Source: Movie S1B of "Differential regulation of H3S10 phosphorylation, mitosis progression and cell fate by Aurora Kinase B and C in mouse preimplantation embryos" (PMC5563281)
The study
The authors raise or lower Aurora kinase B (AurkB) or C (AurkC) in part of the early mouse embryo by injecting mRNA or siRNA, and test what this does to mitosis and later cell fate.

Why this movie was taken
It is the AurkB-overexpression example in a set that also has control, AurkC-overexpression and AurkB or AurkC knock-down embryos. One blastomere of a 2-cell embryo was injected with AurkB mRNA together with Securin-mCherry and H2B-GFP mRNAs, and the embryo was filmed over the 2- to 4-cell period. Red is Securin-mCherry, whose brightness reports the amount of securin, a protein that holds back separase, the enzyme that cuts cohesin. H2B-GFP marks the chromosomes of the injected blastomere and looks yellow where it overlaps red. Uninjected cells carry neither marker. Single panel, fluorescence over a grey transmitted-light image; 14 frames, 15 min apart, clock printed in seconds (35100 to 46800); printed scale 0 to 100 µm.

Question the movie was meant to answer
How do the securin signal and the chromosomes in the injected blastomere behave over time when AurkB is overexpressed?

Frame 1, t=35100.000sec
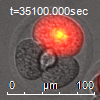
This is a mouse embryo passing from two to four cells inside its zona pellucida. Each blastomere condenses its chromosomes, aligns them on a spindle, and holds sister chromatids together with cohesin while securin restrains separase. AurkB, the kinase of the chromosomal passenger complex, destabilises faulty kinetochore-microtubule attachments and supports checkpoint signalling. APC/C-Cdc20 marks securin for destruction and so frees separase. In many cells it waits until attachments are satisfactory, but in other work on 2-cell mouse embryos securin starts to fall as soon as the nuclear envelope breaks down, before the spindle is complete (PMC10965688). A falling Securin-mCherry signal therefore reports APC/C activity, and anaphase should follow only once most of it is gone. The experiment asks whether excess AurkB alters that timing or chromosome segregation.

The uninjected blastomere has evidently already divided, since two unlabelled cells lie beside a single large labelled one; the small round body between them is probably a polar body. The injected cell is still undivided and rich in securin throughout its cytoplasm, so there is no sign yet that APC/C has cleared it. Its H2B-GFP is concentrated in a compact, irregular central mass within a fainter zone about 20 µm wide, suggesting condensing chromosomes around mitotic entry. The fainter zone could be nucleoplasmic H2B or chromatin out of focus, so nuclear envelope breakdown cannot be judged. The lag behind its sister need not reflect AurkB: the uninjected half of this study's control embryo also appears to divide first.

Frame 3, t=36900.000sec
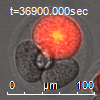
The injected blastomere has very probably broken down its nuclear envelope and entered prometaphase. Its broad H2B-GFP zone persists through 36000 s, but by 36900 s it has collapsed to a dimmer, irregular patch roughly 12-13 µm across, and in the same interval the faint H2B-GFP signal in the surrounding cytoplasm rises by more than half. The earlier halo was therefore probably unbound nuclear H2B held in by an intact envelope, which has now spread through the cell and left mainly condensed chromosomes. Chromosomes tilting out of focus could dim the patch but would not brighten the cytoplasm. The cell has also become rounder, as expected when mitotic entry stiffens the actomyosin cortex.

Securin-mCherry stays high throughout the cell, so separase is presumably still restrained. The signal is at the top of its recorded range in about a third of the cytoplasm, however, so a small early loss to APC/C would not show. No clear metaphase plate is visible, and the chromosomes are probably still capturing spindle microtubules, the stage at which AurkB's correction of faulty attachments matters most. This brief interval cannot be called an AurkB-induced delay. The two uninjected cells remain undivided.

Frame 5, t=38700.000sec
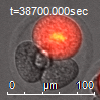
The injected blastomere has gathered its chromosomes onto what looks like a metaphase plate. The irregular H2B-GFP patch had become a bar by 37800 s, and it persists to 38700 s at about 18 by 9 µm with little change in tilt. This is the expected result of congression, in which motors and kinetochore microtubules bring the chromosomes to the middle of the spindle. The plate formed within about 15-30 min of the likely envelope breakdown, so excess AurkB has not prevented alignment. A fainter lobe spreads from one end of the bar, so a few chromosomes may still be joining the plate.

The sister chromatids have not separated, so cohesin probably still holds them. Securin-mCherry remains abundant and at 38700 s is only about 5% dimmer than at 36900 s. That could be the first APC/C-Cdc20-driven loss, but the signal is still saturated in part of the cell and the change is too small to distinguish from bleaching or focus drift. In other work securin is already being destroyed at this point in 2-cell embryos (PMC10965688), so an aligned plate with nearly all its securin may mean slow APC/C activity, or simply a loss that cannot yet be measured.

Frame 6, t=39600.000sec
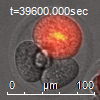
The injected blastomere is still in metaphase, and its securin may have begun to fall. Securin-mCherry is about a fifth dimmer throughout the cytoplasm than at 38700 s, and the chromosomes stand out more clearly against it, while H2B-GFP at the plate stays as bright at its peak. This is the largest single drop so far, but a labelled neighbouring embryo at the edge of the field dims by about the same fraction in the same interval. A shared cause, such as focus or illumination, could therefore explain much of it. The apparent steadiness before this is also weak evidence against bleaching, because the signal was partly saturated. APC/C-Cdc20 activity remains possible, but one step cannot establish it, and it would not by itself show that the checkpoint has been satisfied.

The chromosomes still form a single plate, now narrower and tilted more steeply, as if the spindle had rotated or congression had tightened. The faint H2B-GFP lobe at one end persists and could be late-aligning chromosomes or part of the plate out of focus. The sister chromatids remain together, which fits the considerable securin still present: separase is probably held back until much more has been degraded.

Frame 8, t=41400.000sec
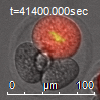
The injected blastomere is still in metaphase, about an hour after its plate first formed, and its sister chromatids have not separated. The faint H2B-GFP lobe at one end of the plate is no longer distinct by 40500 s, when the plate bows into an arch about 19 µm long. By 41400 s it is about 20 µm long, steeper and more uneven, so the lobe was probably plate chromatin or late-aligning chromosomes rather than a persistent laggard. This fits continued spindle adjustment without loss of alignment.

Securin-mCherry falls by about another 15% between 39600 and 41400 s, while the neighbouring embryo dims by only about 5%. That makes some genuine loss more likely, so APC/C-Cdc20 is probably working slowly. H2B-GFP also dims by 41400 s, however, so focus contributes. Securin remains abundant, presumably enough to restrain separase. Slow loss does not show whether the checkpoint is on or off: in other work nocodazole-treated 2-cell mouse embryos degrade a cyclin B fragment slowly even while held in mitosis (PMC10965688). Excess AurkB could prolong this wait by destabilising attachments, but this embryo alone cannot show that.

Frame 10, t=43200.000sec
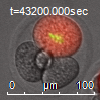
The injected blastomere is still in metaphase about 90 min after its plate first formed, and 105-120 min after probable envelope breakdown. The H2B-GFP bar straightens by 42300 s and stays about 19 µm long near the cell centre, becoming less steep, with a fuzzier, broader outline at one end by 43200 s. No parallel chromatid sets have appeared, so cohesion is evidently holding, and the spindle keeps its chromosomes aligned.

Securin-mCherry is steady to 42300 s, then about 10% dimmer at 43200 s, while the neighbouring embryo does not dim. Securin is still plentiful, so separase is probably restrained. H2B-GFP recovers by 42300 s, so its earlier dimming was focus or plate tilt rather than bleaching. Securin hardly recovers with it, which favours real, slow loss.

Other work gives median times from envelope breakdown to anaphase of 57 and 76.5 min for the mouse second mitosis, depending on the injected reporter (PMC5575289), so this one is long by that standard. It is not yet long for this study: the injected cell of the control embryo also keeps its plate for this long. The wait alone cannot therefore be put down to AurkB; exogenous securin or imaging conditions may slow both cells.

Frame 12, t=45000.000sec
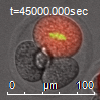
The injected blastomere remains in metaphase, now about two hours after its plate first appeared and 135-150 min after probable envelope breakdown. The fuzzy broadening of the H2B-GFP bar at 43200 s has tightened by 44100 s. By 45000 s the plate is compact, about 20 by 6 µm, and has turned by roughly 10-15 degrees since 43200 s, so the broadening was not early chromatid separation. The spindle evidently still holds and turns its chromosomes as a unit, and the cell shows neither elongation for anaphase nor a furrow.

Securin-mCherry dims by only about 5% over this half hour while H2B-GFP stays bright. What sets this cell apart is less the length of the wait than the securin it has kept. The injected cell of the study's control embryo also waits about this long, but its securin fades gradually and is already down to a fifth or less at the matching stage. Here well over half of the starting signal remains. Alignment alone is therefore not releasing separase, and APC/C is probably working more slowly than in the control cell. Excess AurkB may be keeping a few kinetochores unstable enough to sustain some checkpoint signalling, undetectable here, but a larger dose of tagged securin or imaging stress would also fit.

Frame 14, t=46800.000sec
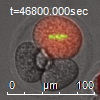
The injected blastomere ends the movie still in metaphase, 150 min after its plate first appeared and 165-180 min after probable envelope breakdown. The spindle turns a little further, taking the tilt out of the plate by 46800 s, but H2B-GFP stays in one bar about 21 by 6 µm. Its slightly lumpy outline probably reflects individual chromosomes shifting. The chromatids have not come apart, so cohesin is evidently still intact. The compact, turning plate suggests a working spindle rather than a collapsing cell.

Securin-mCherry is about 8% paler than at 45000 s, no more than the change in the neighbouring embryo, and still fills the cytoplasm at about half of its early level. The study's control cell divides 150-180 min after envelope breakdown, having lost about 90% of its securin signal by its last undivided frame. This cell has thus waited as long as the control but has not cleared its securin, so separase is presumably still restrained. Partial checkpoint signalling, with excess AurkB repeatedly releasing kinetochore attachments, is one plausible cause. Otherwise weak APC/C activity, more tagged securin or light damage remain possible, and a checkpoint-inhibition test would be needed to separate them. Whether this cell eventually divides is not shown.

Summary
A dividing blastomere aligns its chromosomes while APC/C-Cdc20 destroys securin; once enough has gone, separase can cut cohesin. In 2-cell mouse embryos this destruction normally starts at nuclear envelope breakdown, and the spindle checkpoint restrains it only weakly (PMC10965688). At 35100 s the uninjected blastomere has apparently already divided, while its injected sister is rich in securin and seems to be in prophase. Between 36000 and 36900 s its nuclear H2B-GFP halo collapses as cytoplasmic H2B-GFP rises, which marks envelope breakdown, and a metaphase plate forms by 37800 s. The spindle then keeps the chromosomes in one plate that changes tilt and briefly broadens at 43200 s but never splits. Securin-mCherry falls to about half by 46800 s, though the drop at 39600 s is matched in a neighbouring embryo and is probably partly optical. The cell spends 150 min in metaphase without anaphase or a furrow, and cohesin presumably still joins the sister chromatids. Slow securin removal is the best-supported description; its cause is not shown.

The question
The movie answers the descriptive question clearly for this cell, up to its last frame. The chromosomes condense (35100 s), align (37800-38700 s) and remain in an unseparated plate (41400, 43200 and 46800 s). Securin declines gradually and incompletely. Early saturation hides any first loss, and bleaching or focus accounts for part of the later one.

It only partly answers whether excess AurkB is responsible. The study's control cell, also identified by file order, divides 150-180 min after envelope breakdown, so this cell's 165-180 min without anaphase is at most slightly longer. The clearer difference is securin: the control falls to about a tenth before dividing, whereas this cell still has about half after a similar time. That fits slower APC/C-driven destruction with AurkB, but it compares one cell with one cell, with unknown reporter doses and no checkpoint readout. Eventual division or death is not shown.

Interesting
Securin falls slowly while the chromatids stay joined. Excess AurkB might restrain APC/C through partial checkpoint signalling, or a larger dose of securin might simply take longer to clear. I am fairly sure that securin is retained relative to the control and unsure why. A degradation-resistant securin-mCherry would measure bleaching, matched reporter levels would test dose, and Mps1 inhibition would test checkpoint dependence.

The plate steepens to nearly 40 degrees by 41400 s and is level by 46800 s. Mouse embryos at this stage lack centrioles (PMC3898710), so a spindle with weak cortical anchoring might drift. The tilt change is clear, but whole-cell rotation could cause it. Tubulin and cortical landmarks, filmed in three dimensions with controls, would separate these.

The injected cell enters mitosis only after its sister has divided. Excess AurkB might slow the cell cycle before mitosis, but the uninjected half of the control embryo also appears to divide first, so sister asynchrony or injection itself is at least as likely. Timing envelope breakdown after reporter-only, kinase-dead AurkB and active AurkB injections would test it.

